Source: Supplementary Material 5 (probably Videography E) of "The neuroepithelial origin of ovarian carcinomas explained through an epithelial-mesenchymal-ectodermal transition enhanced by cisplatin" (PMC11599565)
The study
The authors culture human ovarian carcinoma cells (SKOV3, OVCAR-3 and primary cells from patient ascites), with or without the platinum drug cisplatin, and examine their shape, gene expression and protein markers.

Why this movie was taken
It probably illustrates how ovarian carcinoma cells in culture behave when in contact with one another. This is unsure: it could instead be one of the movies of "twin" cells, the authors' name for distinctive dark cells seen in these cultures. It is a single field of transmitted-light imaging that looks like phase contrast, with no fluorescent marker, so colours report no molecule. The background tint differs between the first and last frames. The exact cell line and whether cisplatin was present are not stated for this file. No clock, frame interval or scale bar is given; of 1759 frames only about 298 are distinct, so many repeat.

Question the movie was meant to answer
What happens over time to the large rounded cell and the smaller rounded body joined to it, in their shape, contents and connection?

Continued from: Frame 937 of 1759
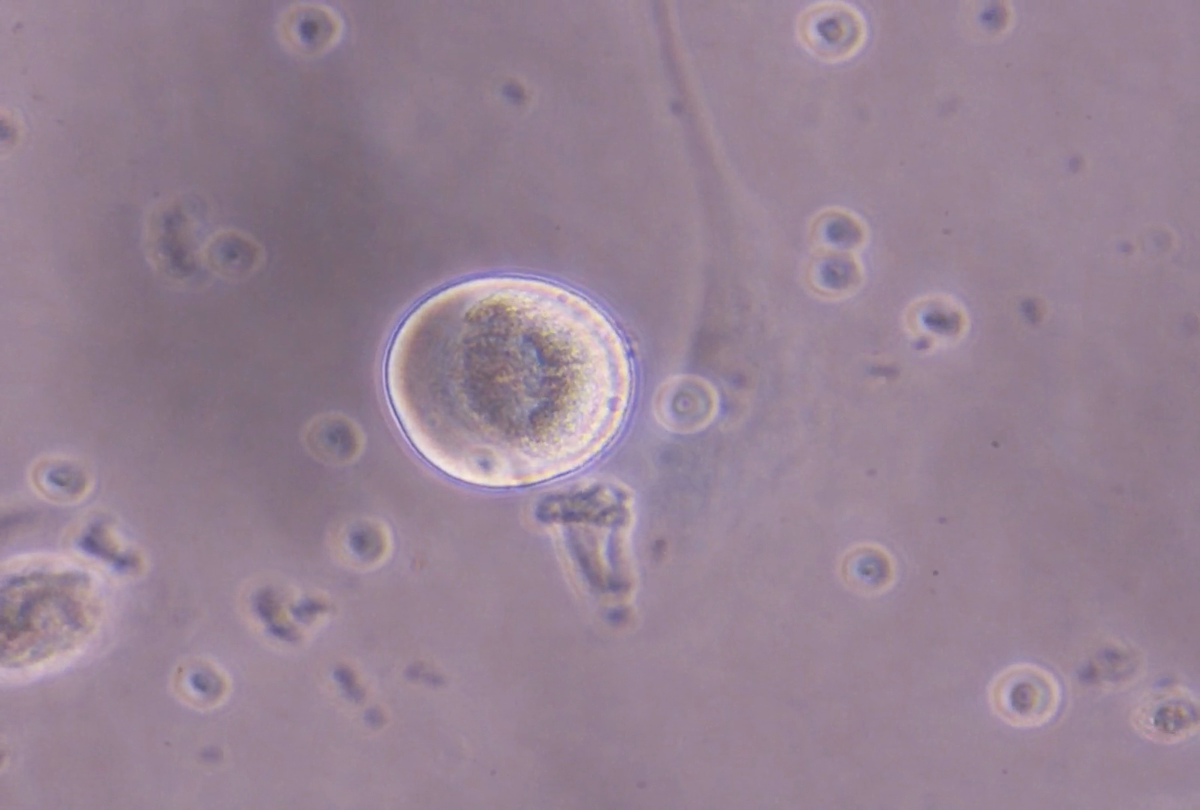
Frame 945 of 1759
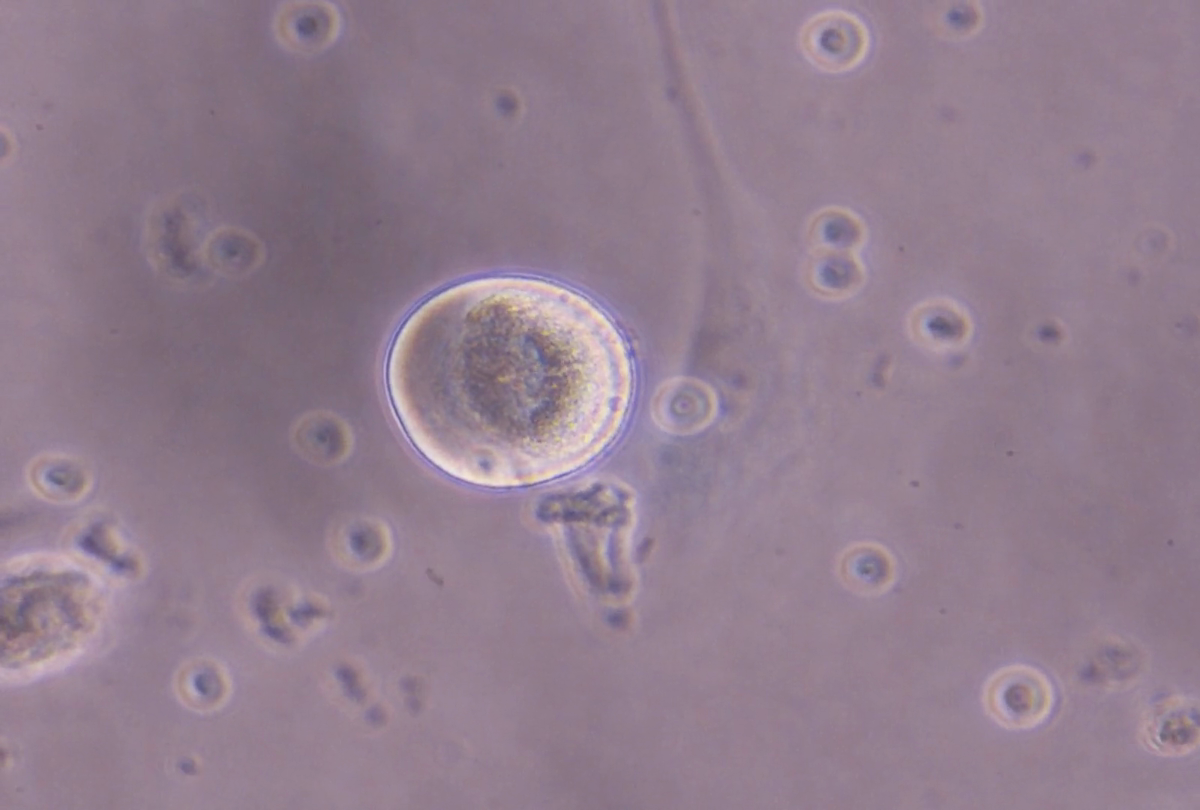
The merged body stays at mechanical rest over this very short interval. Its rounded outline, off-centre granular mass and pale streak all hold, so the contents show no net rearrangement on this timescale. The small inclusion near the margin looks slightly less ring-like again without moving, so the earlier change was probably focus rather than vesicle growth. This stillness does not separate fusion, reversed division or engulfment.

The tapered clump also keeps its shape and direction, pausing after its uneven swings, which fits a tethered remnant moved intermittently rather than a steadily extending cell.

Only loose material moves. An elongated fragment in the open medium turns from lying crosswise to nearly upright, and small round bodies shift slightly in different directions, while the adherent pair keeps its spacing and orientation. Brownian motion plus weak, uneven flow probably explains most of this, though slow crawling by some bodies remains possible.

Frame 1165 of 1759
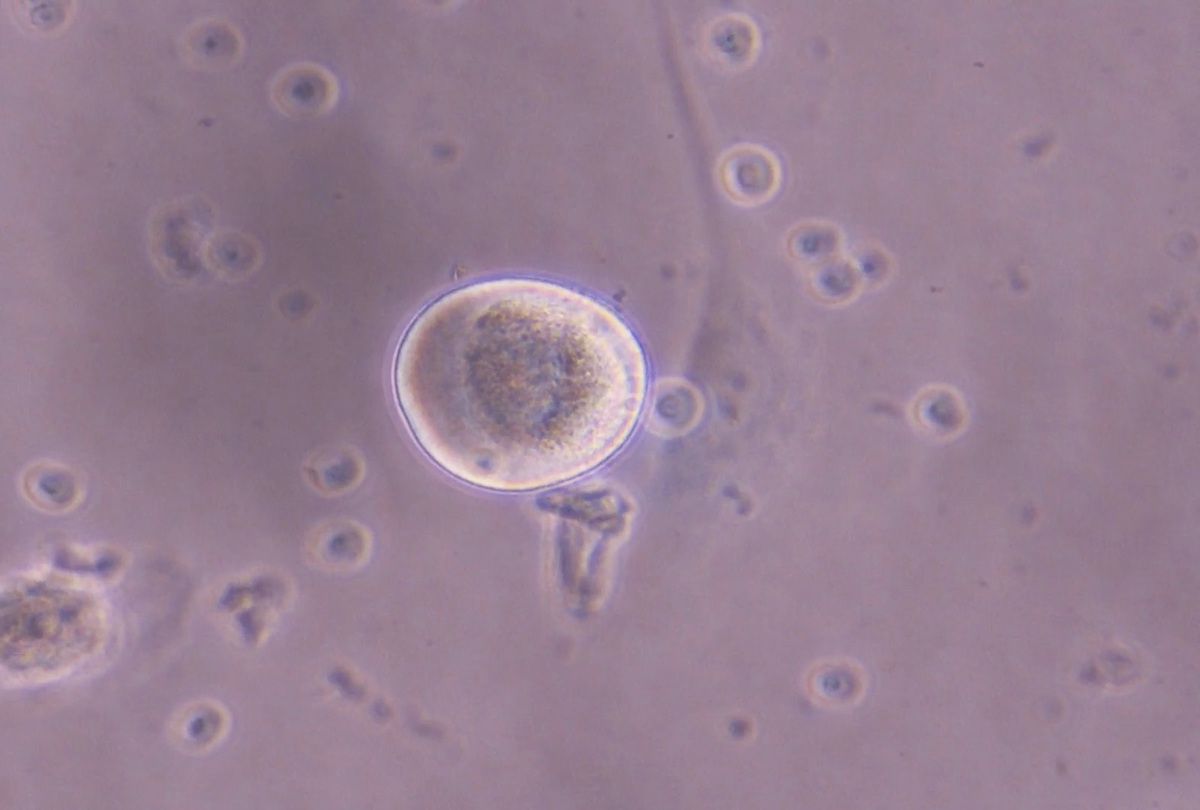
The merged body remains one rounded body at near mechanical equilibrium, with no returning neck or lasting change in outline. Its contents look slightly more even: the pale streak through the granular mass gradually blurs, probably through slow mixing or a small rotation, though focus could contribute. The mass stays off-centre and the marginal inclusion keeps its place, so something still seems to limit mixing. The body wanders slightly, ending up against the small round body over the thin spread cell; touching outlines do not prove adhesion or a second fusion.

The granular neighbour changes more clearly. A faint edge appears over the open substrate about a quarter of the way through and becomes a broad, thin veil by midway, probably a thin lamella or large bleb. This supports renewed protrusion, which an earlier hint left uncertain.

A third small round body approaches the adherent pair and ends beside it. Several free bodies drift in the same general direction, favouring flow, while attached material stays put.

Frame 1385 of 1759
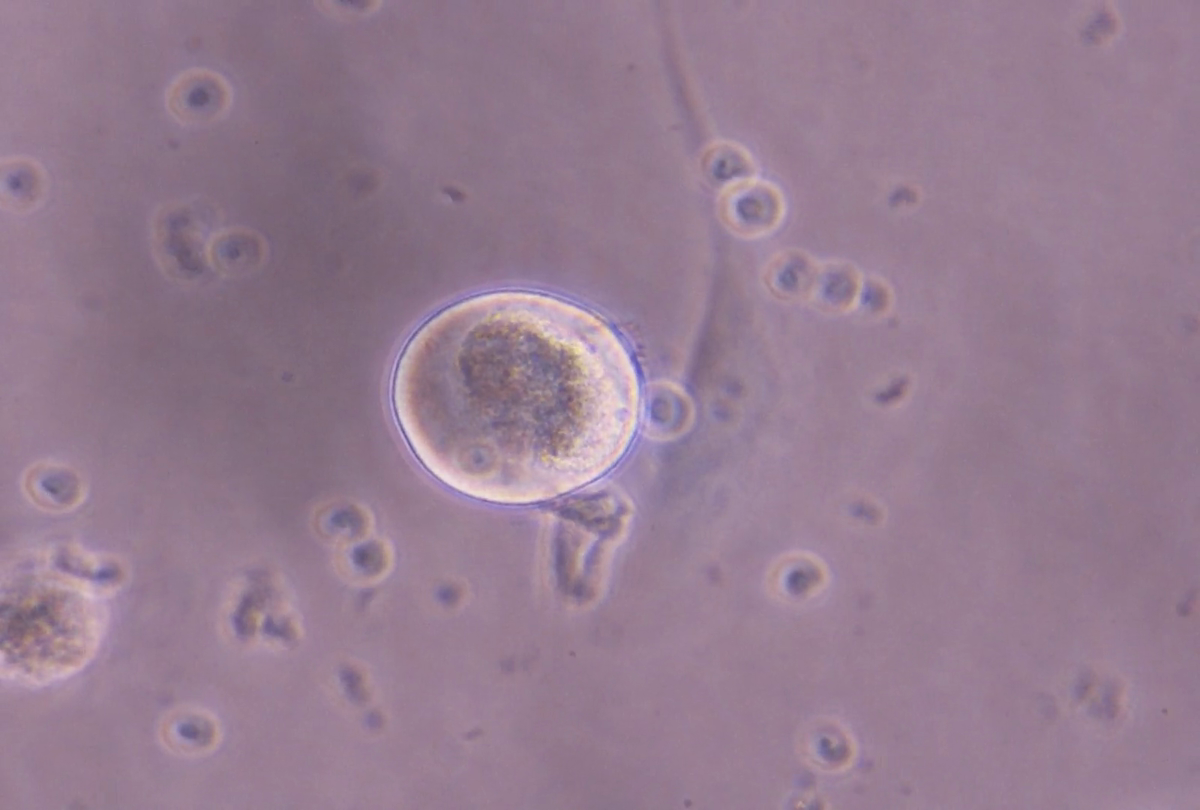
The merged body keeps a steady outline while its interior reorganises, so cortical mechanics are nearly settled but the contents are not. The granular mass changes from a broad, diffuse disc to a bean shape with a sharper edge, without clearly shrinking or darkening, and the pale streak is no longer distinct. Organelles are therefore being rearranged and more sharply confined, and not yet packed into a smaller space; the cytoskeleton could do this, though slow rotation or a focus shift could contribute. The marginal inclusion, which earlier held its place, moves inward and becomes ring-like with a dark centre, perhaps a vacuole holding material. Fine specks collect on the surface facing the thin spread cell, probably adherent debris. Fusion, reversed division and engulfment remain unresolved.

The granular neighbour loses its veil in the second half, so that protrusion was transient: a lamella retracting or a bleb collapsing.

One small round body travels along the thin cell's process until it touches another and stops; the trio lines up in a row and two others come together. Drift followed by sticking, or crawling, could explain these contacts.

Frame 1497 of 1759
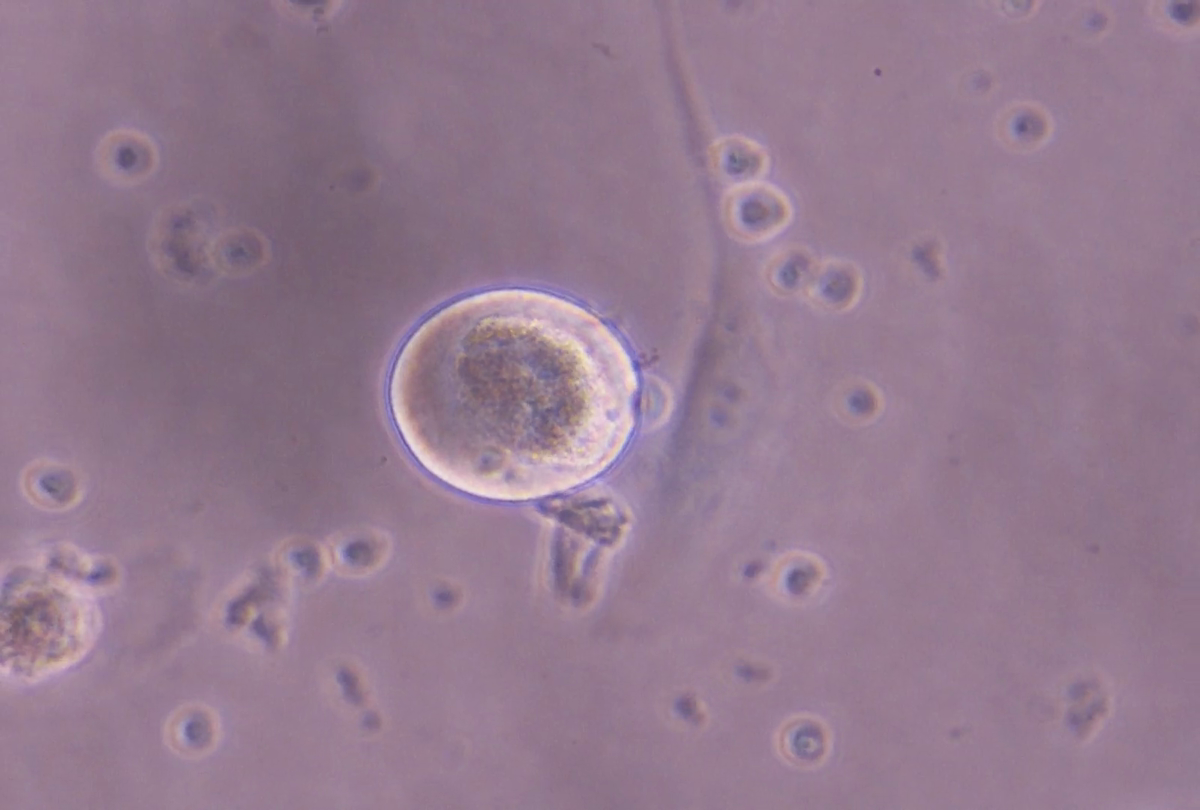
The merged body stays mechanically settled, with no neck returning, but its contact with the small round body over the thin spread cell changes. That body starts outside the margin, slips mostly behind or over the edge by mid-interval, then partly re-emerges, leaving a crescent. Because the overlap partly reverses and the large outline does not dent lastingly, loose sliding above or beneath a thick dome seems likelier than engulfment or a second fusion. The granular mass keeps its bean shape. The marginal inclusion slides part of the way back toward the margin while its ring weakens and partly returns, so it is probably mobile or carried by a small rotation of the body, with focus adding to the ring's changes.

The granular neighbour's faint veil reappears over the open substrate and persists, so its earlier loss was not final; repeated lamellar protrusion or blebbing fits, though focus may alter visibility.

The third member of the row detaches and moves away, so that contact was weak. Elsewhere, two touching bodies separate, shift toward a ragged clump and meet again; one becomes pear-shaped, hinting at active crawling alongside drift.

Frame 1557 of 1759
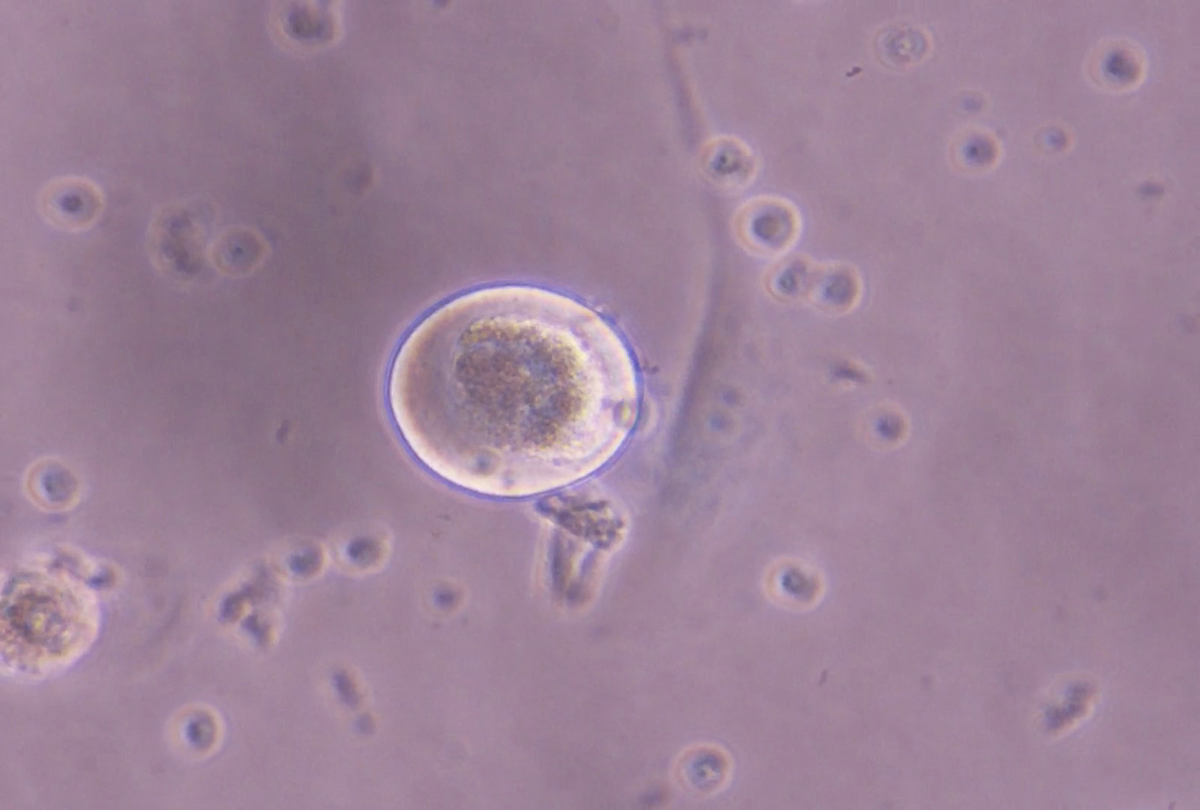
The merged body stays mechanically settled, with a steady outline and a granular mass that keeps its bean shape, while the small round body at its margin repeats its back-and-forth movement. That body first slides almost fully clear as an intact ring, then slips back until only a crescent remains outside and a small refractile spot, probably part of it, shows through the margin. A second reversal, with no dent or new neck, strengthens loose sliding above or beneath the dome over engulfment or a new fusion. It leaves the original joining unresolved: fusion, reversed division and engulfment still fit.

The two small bodies that met along the thin cell's process come apart in the second half. The larger moves toward the adherent pair, changing between angular and round, so it may be crawling; their earlier contact was weak. Free bodies travel in differing directions, while the pair and the tapered clump stay anchored. The granular neighbour's veil remains faintly visible.

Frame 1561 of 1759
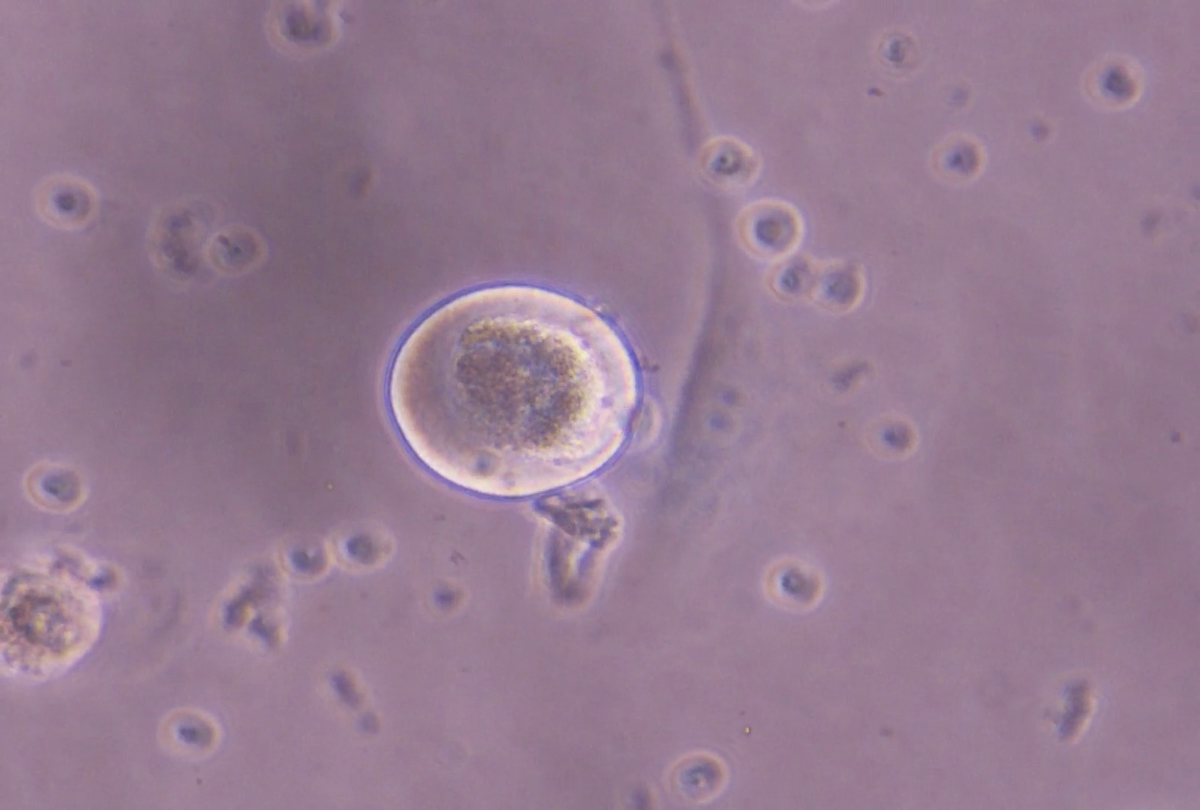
The merged body stays at mechanical rest over this very short interval: its outline, bean-shaped granular mass and marginal inclusion all hold, so neither the cortex nor the contents rearrange measurably.

The small round body at its margin slips slightly outward again. Its exposed crescent widens and the refractile spot seen through the margin fades, while the large outline shows no lasting dent. This small third reversal fits loose sliding or jostling above or beneath the dome, although a slight tilt or focus change could also dim the spot. It does not help separate fusion, reversed division and engulfment as the origin of the merged body.

Free bodies shift by small amounts, many in roughly the same direction, and two elongated fragments turn, so weak flow plus Brownian motion probably explains most of this movement. The adherent pair and the larger body beside it keep their arrangement, and the tapered clump stays anchored, consistent with adhesion.

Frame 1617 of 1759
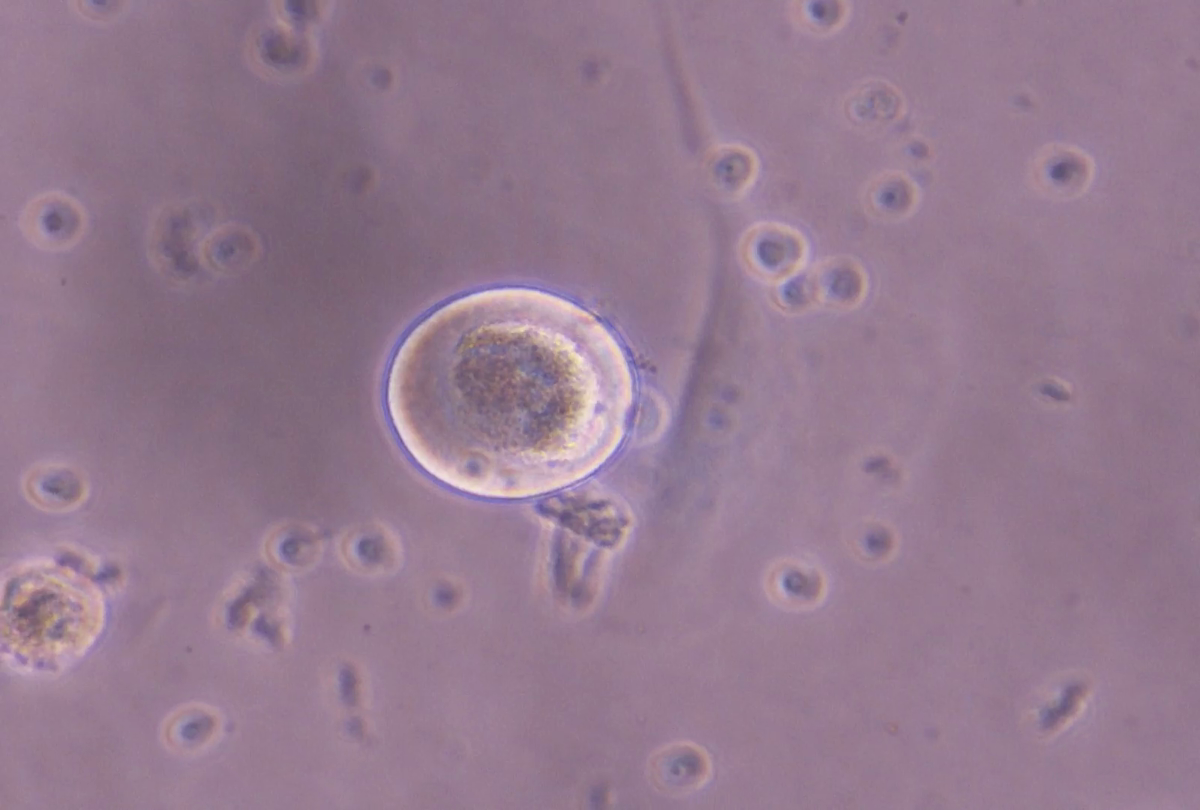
The merged body keeps its oval outline and bean-shaped granular mass, so there is no large-scale reshaping, but the clear rim facing the spread cell widens slightly as a second dark inclusion there shifts inward with the mass's edge. A sideways shift is hard to put down to focus alone; organelle gathering or a small rotation could cause it. The small round body at the margin slips inward by mid-interval, when a dark spot shows through the edge, then emerges as a wider crescent than before. Another reversal without a lasting dent or neck favours loose sliding over engulfment. The origin of the merged body stays unresolved.

The granular neighbour's veil shrinks to a faint streak and is nearly gone by the end, so this protrusion too was temporary.

The larger body beside the adherent pair becomes briefly angular, rounds again and closes the gap, touching the nearer member from the second half onward. The shape change before contact hints at active crawling, though a nudge from flow could do the same.

The thin spread cell stays flat and in place. Its two dark spots keep their spacing and are probably nucleoli, though attached particles could look similar. Free bodies and fragments drift past in a roughly shared direction, consistent with flow, while the tapered clump remains anchored.

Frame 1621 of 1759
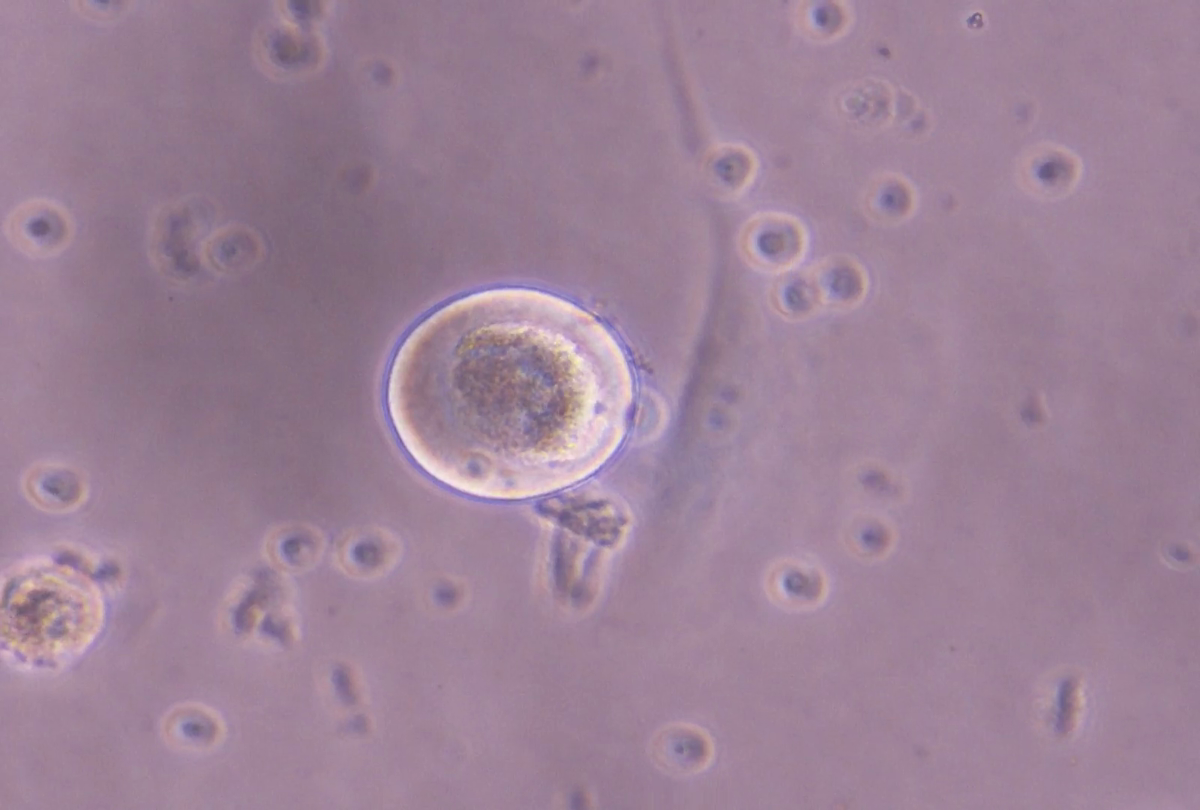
The merged body stays at mechanical rest over these few frames: its rounded outline, bean-shaped granular mass and marginal inclusion all hold, so there is no sign of renewed division or internal rearrangement. The small round body at its margin keeps about the same exposed crescent, while a dark spot at the edge looks stronger. This is probably slight jostling or tilt of a body overlapping the dome, and it adds nothing about how the merged body arose.

The larger body beside the adherent pair rounds up and backs off slightly, loosening the contact. The weak adhesion I suggested was therefore brief at most, whereas the pair itself keeps its spacing and probably adheres more firmly.

Loose fragments turn, and one shifts and blurs, probably tumbling or leaving focus. Several free bodies drift one way while others move differently, consistent with weak flow plus Brownian motion. The tapered clump stays anchored.

